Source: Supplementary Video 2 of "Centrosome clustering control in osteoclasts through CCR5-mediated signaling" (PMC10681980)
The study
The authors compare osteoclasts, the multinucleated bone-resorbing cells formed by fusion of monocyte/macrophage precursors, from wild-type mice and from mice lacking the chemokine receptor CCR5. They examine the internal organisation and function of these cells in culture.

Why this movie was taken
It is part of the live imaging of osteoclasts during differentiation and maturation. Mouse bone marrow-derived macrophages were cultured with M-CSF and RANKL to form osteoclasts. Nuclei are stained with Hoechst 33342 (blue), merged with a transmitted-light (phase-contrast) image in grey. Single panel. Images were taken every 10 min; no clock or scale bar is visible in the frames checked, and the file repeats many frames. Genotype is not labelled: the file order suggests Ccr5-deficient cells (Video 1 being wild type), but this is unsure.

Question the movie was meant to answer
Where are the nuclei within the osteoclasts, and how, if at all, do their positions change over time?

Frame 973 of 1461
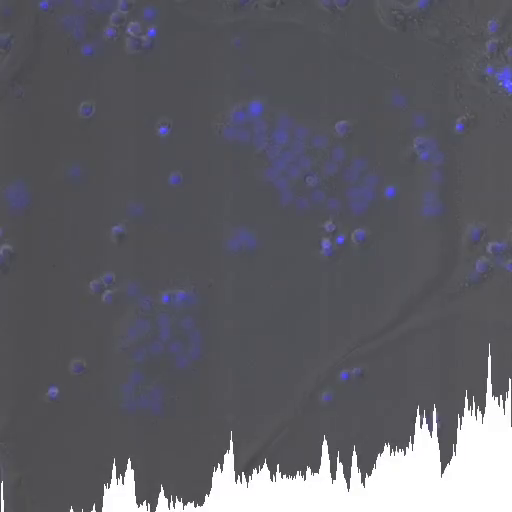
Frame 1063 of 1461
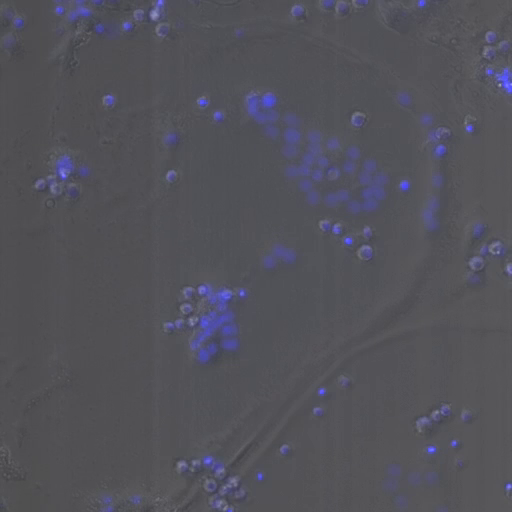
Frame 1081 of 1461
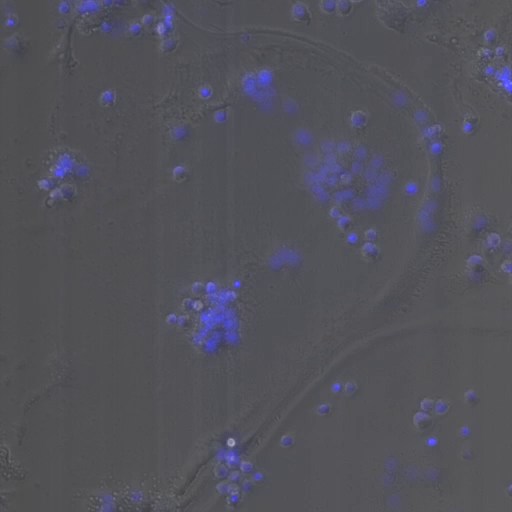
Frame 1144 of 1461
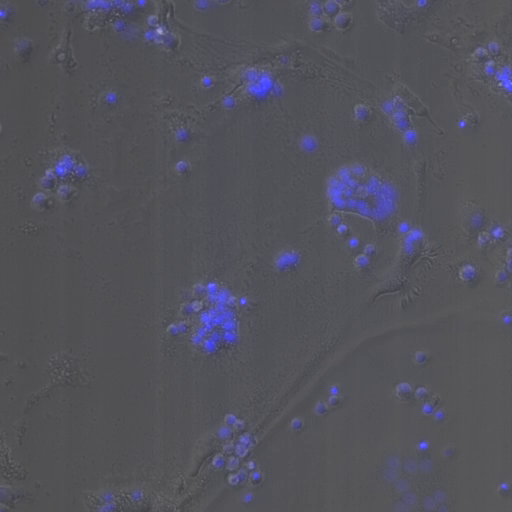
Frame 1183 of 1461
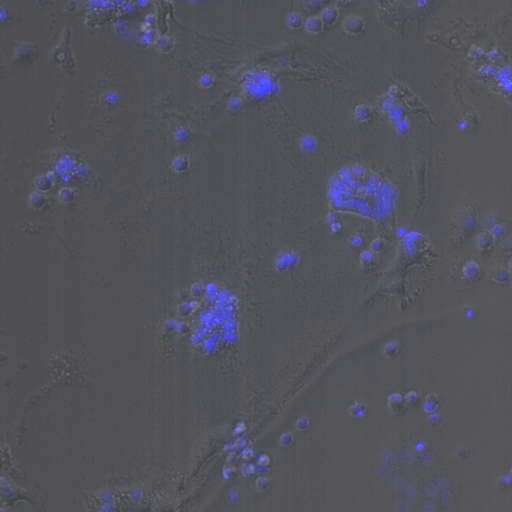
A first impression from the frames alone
The central nuclear band parts abruptly, apparently between two successive images, and its halves move in opposite directions. At 1079 the ring and upper-left group still form a continuous, spread band. At 1081 the ring is smaller, hazier and shifted away, while the upper-left group has jumped toward the upper margin, leaving a gap with two nuclei. These frames appear to be consecutive acquired images, about 10 min apart on the stated interval. Earlier drift took hours to cover similar distances. Recoil in opposite directions resembles release of stored tension, as when a stretched link or adhesion fails, more than steady motor transport. The step precedes the ring's tight compaction and may be the mechanical trigger of the right-side collapse.

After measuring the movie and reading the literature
Nuclear band parts as one osteoclast retracts
Near the end of one giant bone-resorbing cell's recording, a band of nuclei thins and then parts with its fastest movement in a single 10-minute interval, about an hour after another part of the same cell had already begun to shrink; whether it snapped under tension cannot be told at this frame rate.

Not testable here: whether the band was under tension, what broke, and whether the cell was dying. There is no actin, membrane or death marker, and images are 10 minutes apart.

The cell is a giant osteoclast whose nuclei form a ring joined by a band to an upper-left group, with a looser cluster at lower left. It matches the Ccr5+/+ row of Fig. 2C, so it is very probably wild type.

The parting is real. The two frames are consecutive acquired images and the field does not shift. Template tracking gives separation steps of 2.4, 5.1, 17.8, 8.6 and 1.5 px across images 105 to 110. The marked interval is the fastest, the upper-left group moving 12.9 px one way and the ring 4.9 px the other. This is sharper than my first measurement suggested; that one was spoiled by changing ring outlines. The parting is still not a single event: the band thins from 26 to 14 px beforehand, and the empty stretch grows from 12 to 66 px over the next 50 minutes.

Was it the trigger of the collapse? Not of the whole cell's retraction. The lower-left cluster began contracting 60 to 90 minutes earlier. That is one of three measured groups. The ring and a small triplet compacted afterwards, and the ring, after drifting right, stalled for 20 minutes and moved again from the parting onward. On the right side the reader's order therefore stands, although order does not show cause. Continued ring movement at images 110 to 112 looks more like active contraction than passive recoil (inference).

I favour end-stage retraction spreading across this cell, with the band dividing between two contracting groups. Brightening is confined mostly to the collapsing groups, and four of four groups then stay within 2 px to the end. The authors imaged until apoptosis. Recoil as a right-side trigger remains possible, about one in five; viable fission is less likely given the immobility.

In the other half of Supplemental Movie 1, two nuclear clumps also draw apart near the end, but that strand already had a dip at the same place, so it is only a partial repeat.

The paper does not describe the parting. Fig. 2C stops about 90 minutes before it, and Fig. 2D and 2E show a single WT end cluster. Thinning and breaking bridges between osteoclast compartments were filmed in 2012. What is added is timing in one cell, so the interest is low.

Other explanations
1. A strained bridge fails, halves recoil, and this sets off right-side compaction: about 22%. For: one fastest step (17.8 px) then smaller ones, opposite motion, ring restarting and brightening from that interval. Against: thinning and slower separation before it (2.4, 5.1 px); decay is not smooth, the ring moving again by 5.1 and 5.8 px at images 110 to 112, which suggests continuing active contraction; one isolated gap nucleus stays still; lower-left collapse came earlier, so it did not start the cell-wide retraction. Elastic recoil usually takes seconds to minutes (established knowledge), so 10 min sampling neither shows nor excludes it.
2. Viable fission into daughter osteoclasts: about 9%. For: published bridge thinning looks alike. Against: 4 of 4 groups compact or brighten and stay immobile for about 4.5 h. No viability test possible.
3. Motor-driven nuclear transport: about 3%. Untested; the accompanying compaction of other groups argues against it.
4. Missing image, splice, drift or focus: about 1% for the separation. Focus varies (images 101 to 102 hazy), so the haze at 1081 is not evidence of biology.

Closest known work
Nearest: PMC3349023 (opened, passages), Jansen 2012. Live microscopy of mouse bone-marrow and rabbit osteoclasts; compartments with nuclei joined by a bridge that becomes very thin and often breaks, some parts holding apoptotic nuclei. Same: a multinucleated osteoclast divides at a thinning link. Differs: daughters often viable and re-fusing, a small mononuclear cell crossing the bridge. What is left as new here: only the per-image kinetics of nuclear groups and the lower-left-before-ring order, in one cell.
PMC3397214 (opened): same authors, fission takes a few hours or less. PMC7938889 (opened, passages): in vivo fission into motile osteomorphs; differs in viability. PMC10703810 (opened, passages): fusion, fission and apoptosis by time-lapse, giant osteoclasts on plastic fusing until apoptosis; no nuclear-group kinetics in the passages read. PMC10681980: source. Nine searches found no paper on this exact event; that is a limited search.

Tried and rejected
Missing or swapped image: rejected. Stage drift: rejected. A check's segmentation split one image at 1069/1072 (compression settling); fixed in a check. Ring-label centroids change composition from image to image, so their +17 px step at 106 to 107 is withdrawn in favour of template tracking. 'Far' round cells crawl about 3 px per image and are not a drift control. Top-field texture rises gradually with no clear onset, and left-field texture rises once at images 96 to 99; both are unspecific. My earlier statements that the ordering argues against any trigger, and that the other movie simply repeats the event, were too strong and are narrowed.

